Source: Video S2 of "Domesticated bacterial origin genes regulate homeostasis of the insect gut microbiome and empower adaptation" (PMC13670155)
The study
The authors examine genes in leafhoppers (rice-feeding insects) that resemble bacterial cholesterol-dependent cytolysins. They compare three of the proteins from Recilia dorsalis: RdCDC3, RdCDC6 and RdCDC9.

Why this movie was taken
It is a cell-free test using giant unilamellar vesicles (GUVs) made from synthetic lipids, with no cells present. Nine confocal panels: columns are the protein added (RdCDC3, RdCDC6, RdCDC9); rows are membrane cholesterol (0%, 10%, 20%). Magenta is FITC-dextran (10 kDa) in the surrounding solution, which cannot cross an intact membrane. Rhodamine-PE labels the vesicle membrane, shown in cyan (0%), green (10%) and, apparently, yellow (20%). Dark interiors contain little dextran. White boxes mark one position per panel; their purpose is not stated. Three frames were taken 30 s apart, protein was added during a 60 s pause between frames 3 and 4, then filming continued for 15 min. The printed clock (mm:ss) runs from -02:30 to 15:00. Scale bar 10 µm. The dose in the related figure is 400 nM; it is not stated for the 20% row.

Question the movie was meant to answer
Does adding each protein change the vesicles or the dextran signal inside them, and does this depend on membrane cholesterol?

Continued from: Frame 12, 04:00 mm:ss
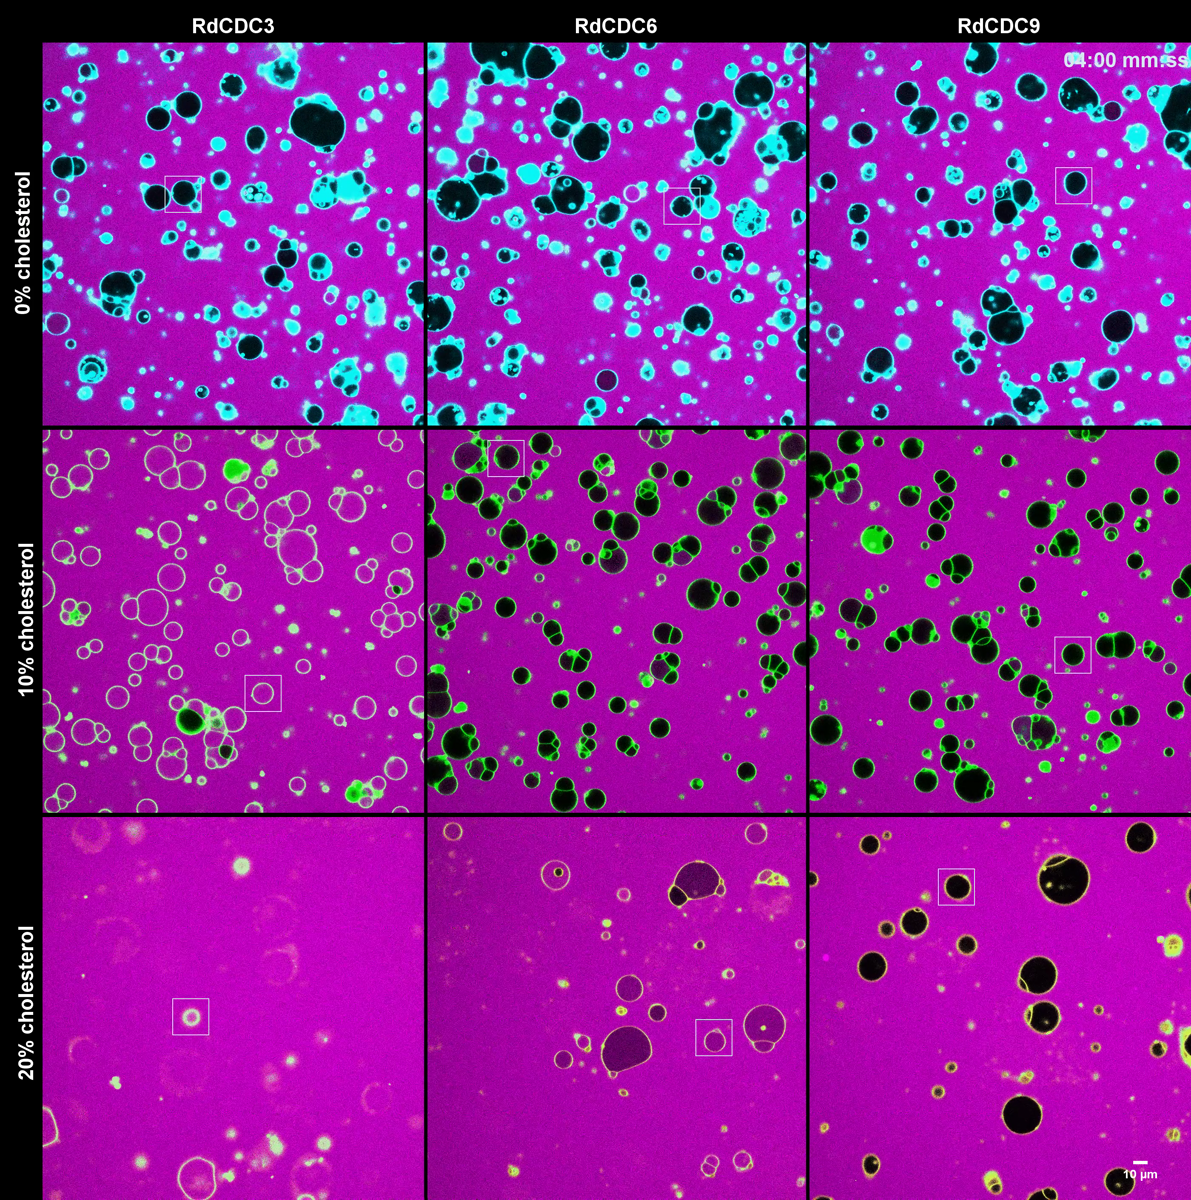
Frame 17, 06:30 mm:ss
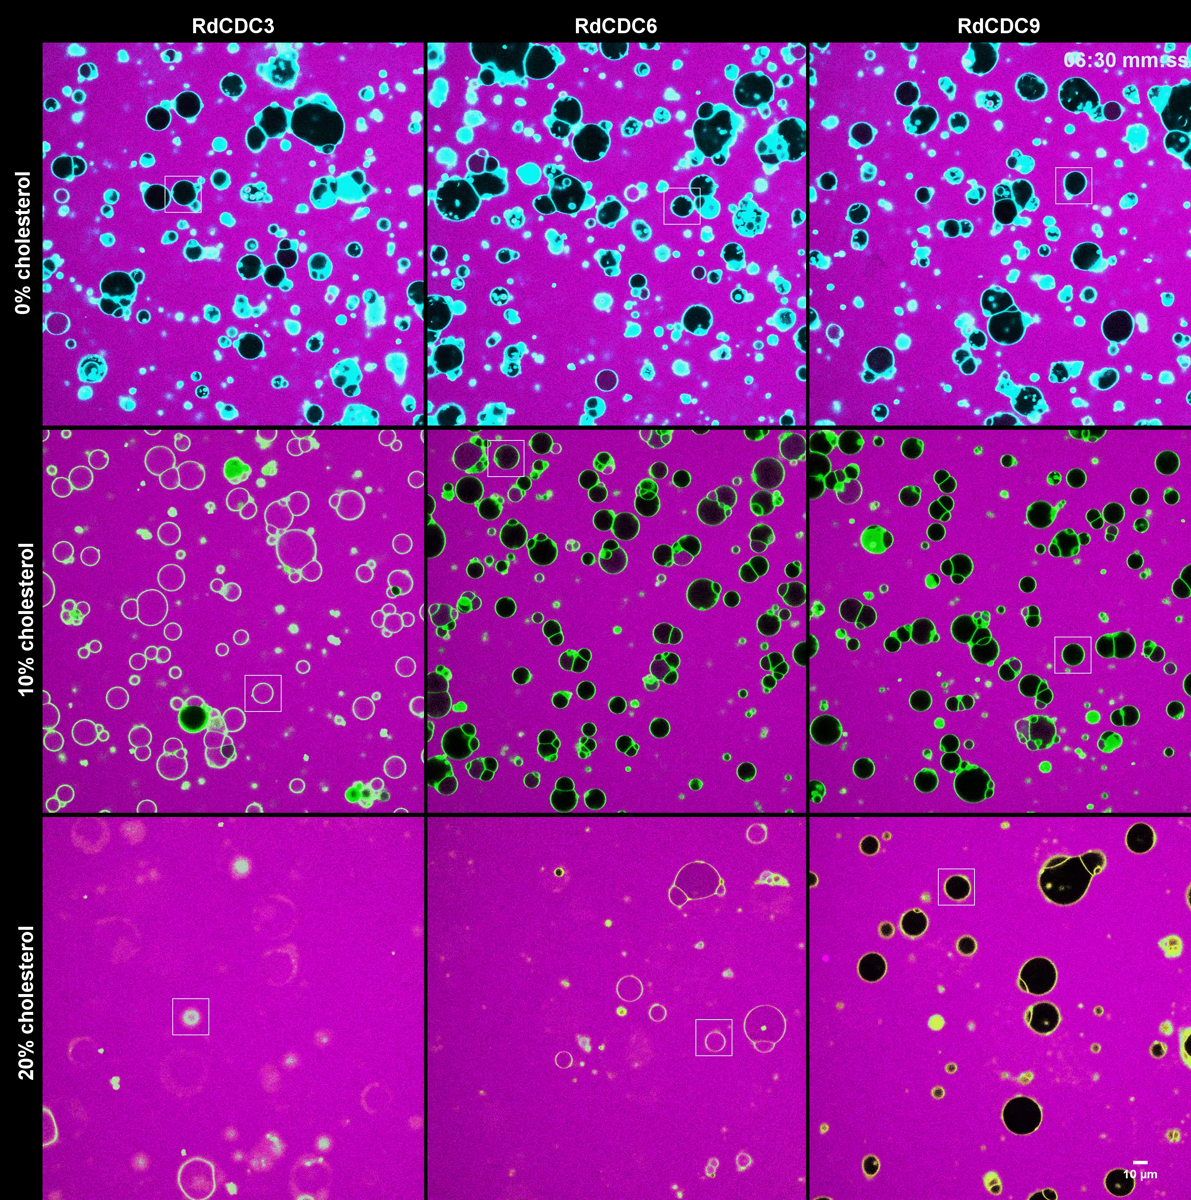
RdCDC6 pores continue to admit dextran at 20% cholesterol, but perforated vesicles do not all survive. The large two-chambered vesicle fills gradually until both lumens reach about 85% of the outside level. Its smaller chamber began to leak only around 04:00, about 90 s after the main one, then filled over some two minutes and caught up, so the chambers were breached separately. The biggest vesicle, about three-quarters full at 05:00, is gone by 05:30, leaving a faint lipid patch where it sat, which points to rupture rather than drift. The leaky ring around a small vesicle vanishes between 06:00 and 06:30, leaving the inner one dark. Perforation and destruction are therefore not separate fates: continued insertion probably destabilises some membranes. Equilibrating solutes could also remove the density difference that holds intact vesicles down, letting some drift away.

At 10% cholesterol, RdCDC6 fills slowly: about a quarter of lumens, including the boxed one, now hold roughly a fifth or more of the outside dextran. RdCDC3's shielded 10% vesicle keeps its last chamber closed. RdCDC9 vesicles stay sealed even where a neighbour has come to rest against a large 20% vesicle. Most 0% lumens still exclude dextran, but one isolated vesicle in the RdCDC6 panel has become half full behind an intact rim.

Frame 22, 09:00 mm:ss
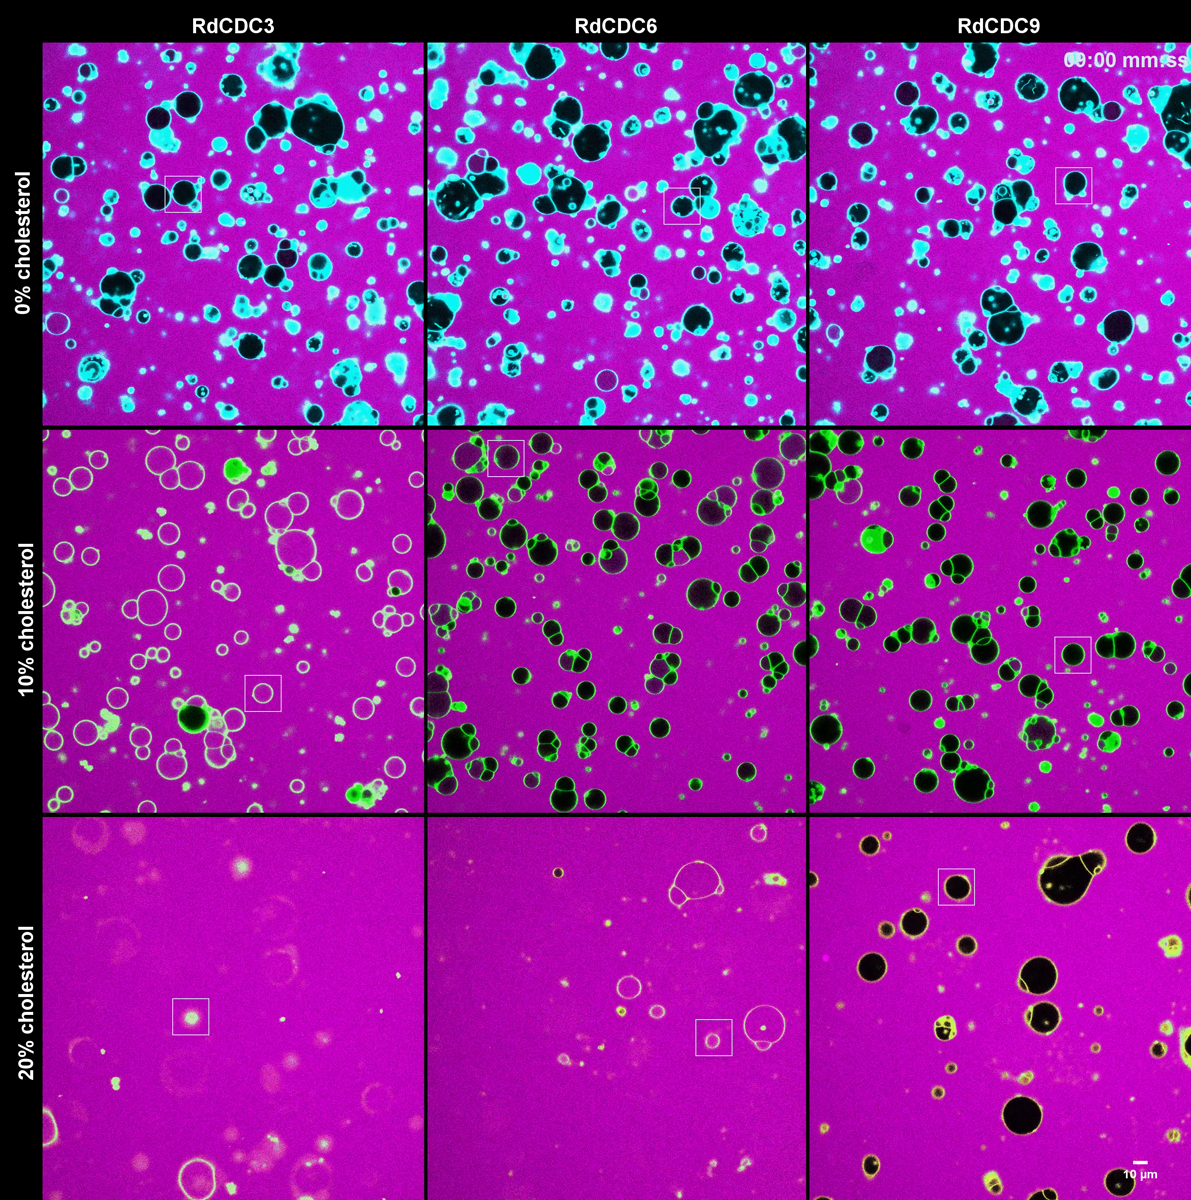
RdCDC6 has largely finished filling the 20% cholesterol vesicles. The large two-chambered vesicle, the last big one to lag, exceeds 90% of the outside dextran by about 08:00 and keeps a continuous rhodamine-PE rim, so its pores persist without bursting it. Smaller perforated vesicles fare worse: the boxed ring tightens from about 14 to 9 µm, and another shrinks to a lipid clump between 08:30 and 09:00. The small inner vesicle stayed dark for two minutes after its shell vanished, but is now about a third full.

Lipid loss or collapse could explain the shrinkage, but so could rising vesicles, leaving only a cap in focus. With RdCDC3 at 20%, the boxed ring is now a bright spot and several small neighbours are blurred discs, while the ghosts and one large ring stay in focus, which favours rising there. The 0% vesicle that leaked before protein has shrunk too.

At 10%, RdCDC6 keeps filling: nearly a third of lumens exceed a fifth of the outside level, so time partly makes up for scarce cholesterol. RdCDC3's 10% rings mostly persist, though some small ones are now clumps. RdCDC9 vesicles and most 0% lumens stay sealed. Two large 0% compartments vanished abruptly with RdCDC6, by bursting or detaching.

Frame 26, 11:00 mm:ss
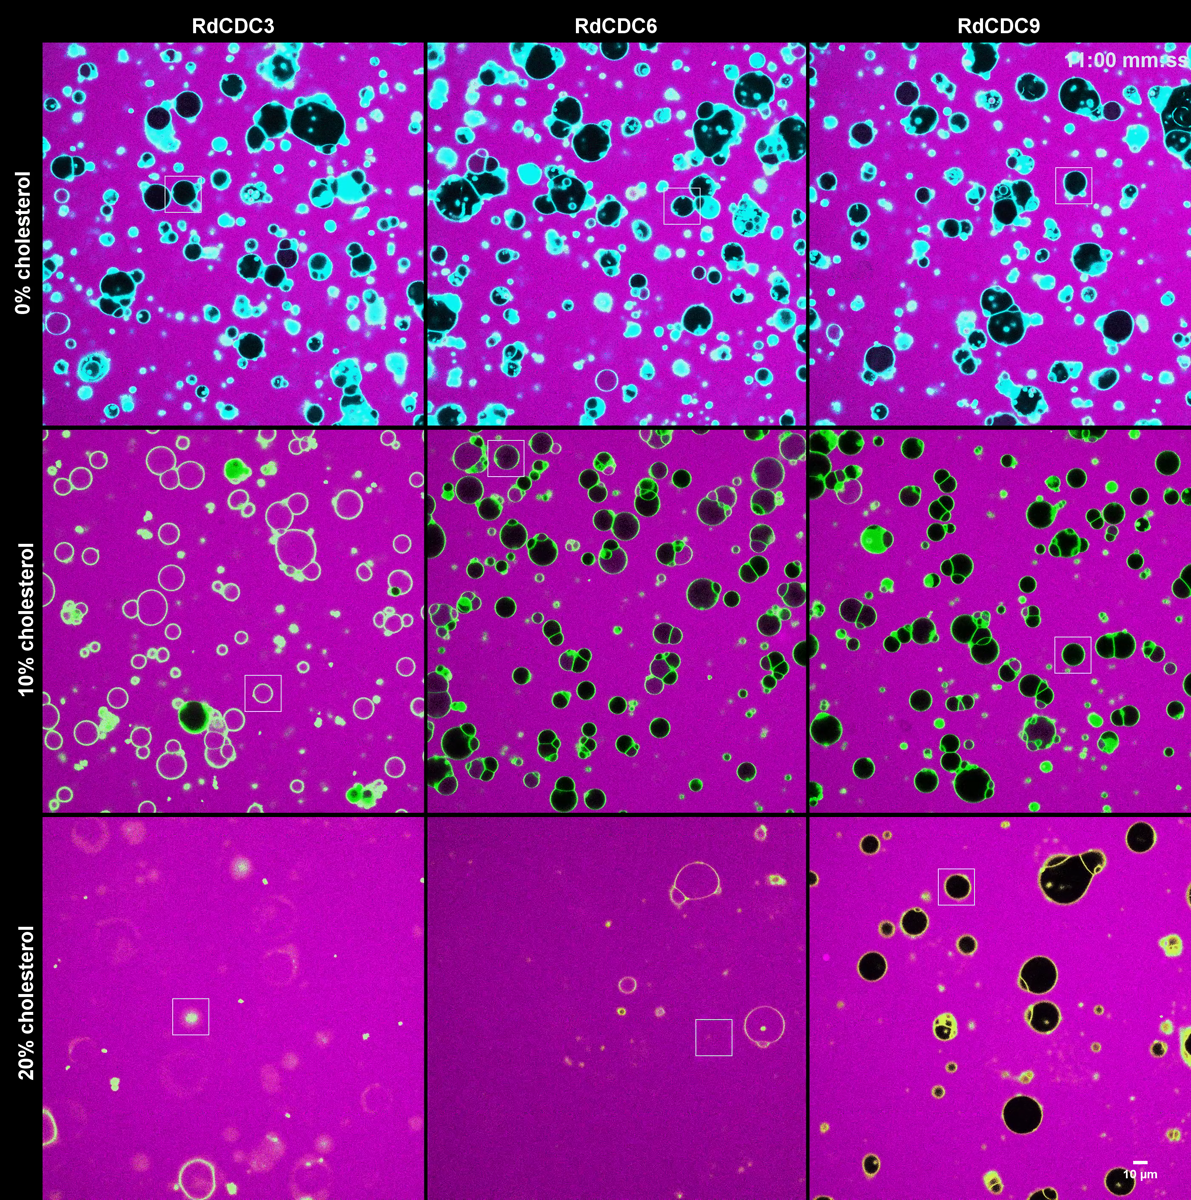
RdCDC6 has now breached the small 20% cholesterol vesicle that outlived its leaky shell. Its lumen was about a third full at 09:00, half full at 09:30 and over 80% full at 10:00; it persisted as a small ring at 10:30 and was gone by 11:00. Losing the shell probably let protein reach this membrane, and pores opened only after a delay of at least two minutes.

Perforated vesicles also keep getting smaller. The boxed ring tightens to a spot by 10:30 and is no longer visible at 11:00, while the central ring narrows from about 16 to 11 µm as the two largest vesicles almost keep their size. That difference argues against a shared focus shift, though individual vesicles could be rising. Once pores release the trapped volume, lipid loss can shrink a vesicle without bursting it.

At 10% cholesterol, RdCDC6 goes on filling slowly: about two-fifths of lumens now hold more than a fifth of the outside dextran, against very few with RdCDC9. RdCDC3's shielded vesicle holds at most a trace in its last chamber. RdCDC9 and most 0% membranes remain sealed.

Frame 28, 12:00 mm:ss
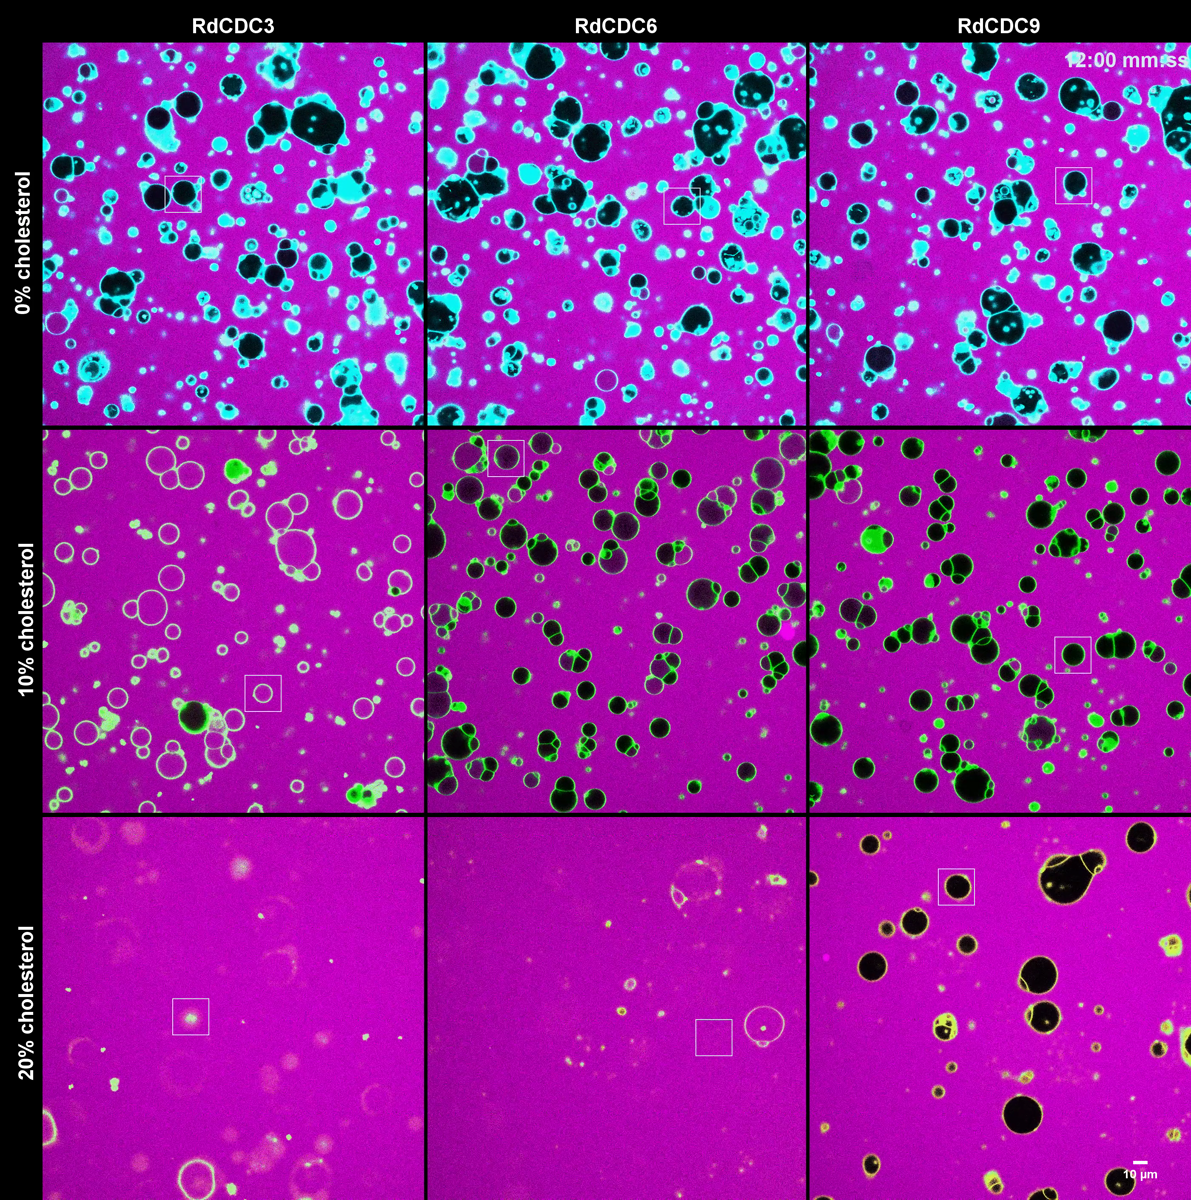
RdCDC6 has now broken up the main chamber of the large two-chambered 20% cholesterol vesicle. Its rhodamine-PE rim was continuous through 11:30, but by 12:00 only a faint, speckled, interrupted outline remains in place, much like the early RdCDC3 ghosts. The adjoining small chamber and the other large vesicle keep sharp rims despite some refocusing, so defocus alone is unlikely. The filled membrane therefore held for about four minutes, then probably gave way as inserted protein accumulated or lipid was lost. The abrupt final step suggests a tear that spread, probably leaving lipid behind on the glass. Listeriolysin O, a bacterial relative, forms pores and then dissolves membrane from the edges of defects in bilayers with enough cholesterol (PMC4841516); a similar action here would fit, but is not shown.

The central ring has shrunk further to a thick-rimmed remnant, a slower form of loss or a vesicle rising.

Elsewhere cholesterol dependence holds. RdCDC6 fills 10% lumens only partly, and most 0% vesicles rearrange but stay dark. RdCDC3's shielded 10% vesicle is no longer closed: its last chamber has begun to brighten, reaching about 20% of the outside dextran behind its thick wall. RdCDC9 vesicles stay sealed.

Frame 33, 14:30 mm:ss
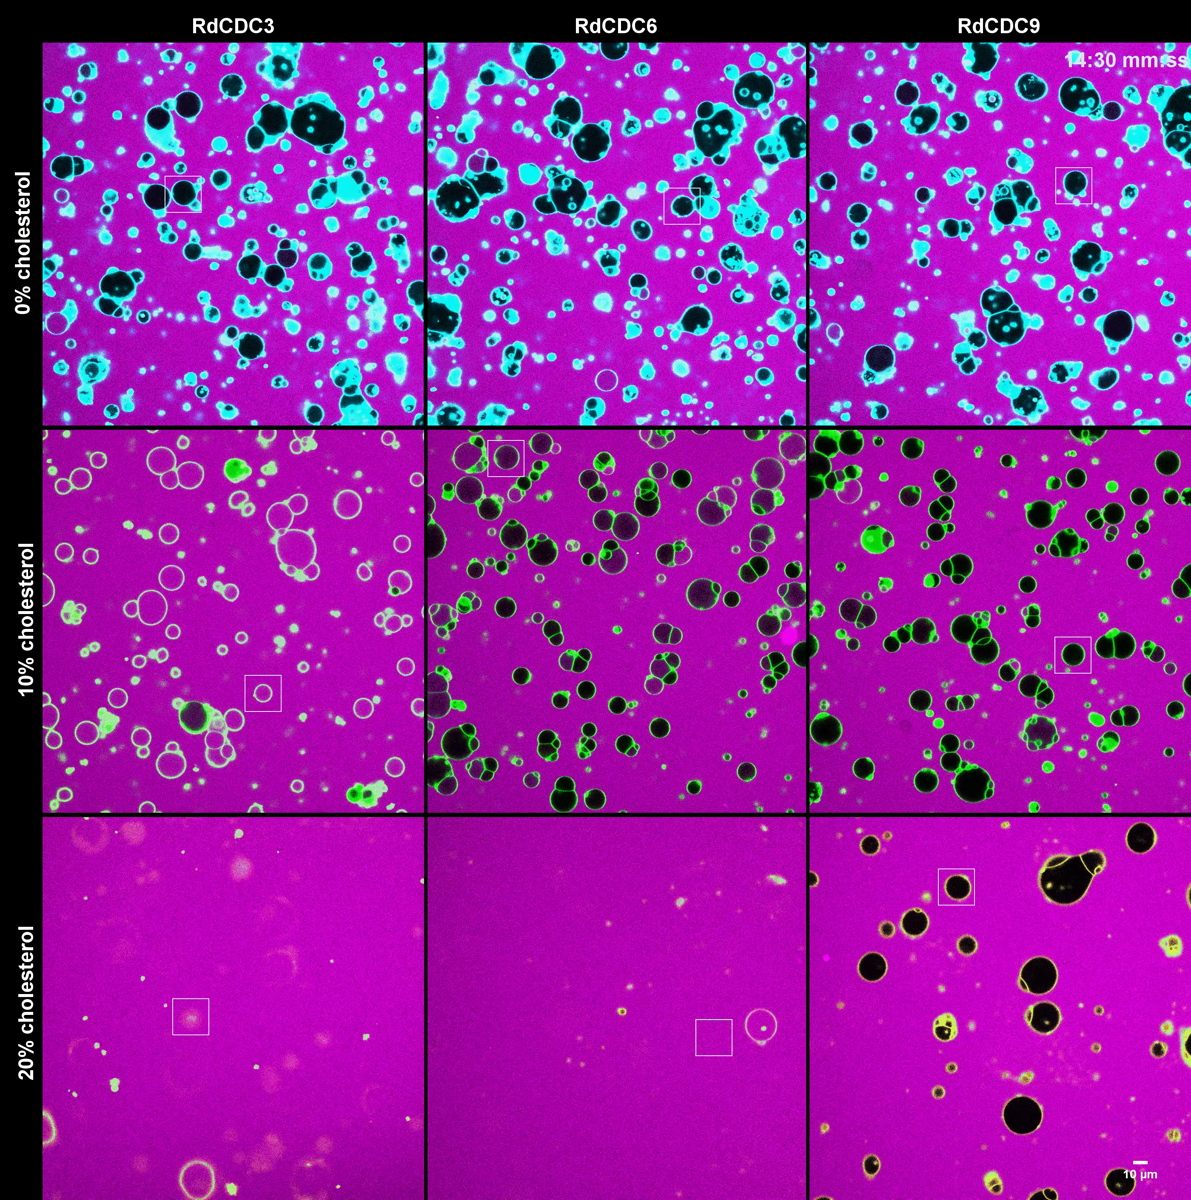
RdCDC3 is steadily filling the last chamber of the shielded 10% cholesterol vesicle. The lumen, which first brightened at about 11:00, rises from roughly 20% of the outside dextran at 12:00 to 40% now while its thick rhodamine-PE wall persists, so it is leaking through pores rather than tearing. Its extra bilayers therefore delayed RdCDC3 rather than excluding it. Protein probably had to perforate them one after another, and a spread of minutes is plausible for such a sequence.

RdCDC6 has all but cleared the 20% membranes. The outline of the ruptured chamber dims, but scattered lipid patches stay exactly where its rim lay for at least two minutes, which fits residue stuck to the glass. Its small neighbouring chamber collapses over two minutes to a clump, and the central ring becomes a spot. The last large ring, slowly narrowing since about 11:00, now shrinks faster, from about 29 µm originally to 22 µm, while staying sharp. Size thus slows this loss rather than preventing it, although some rise out of focus remains possible.

RdCDC6 has left nearly half of the 10% lumens with more than a fifth of the outside dextran, against about one in twelve with RdCDC9. Most 0% vesicles stay sealed.

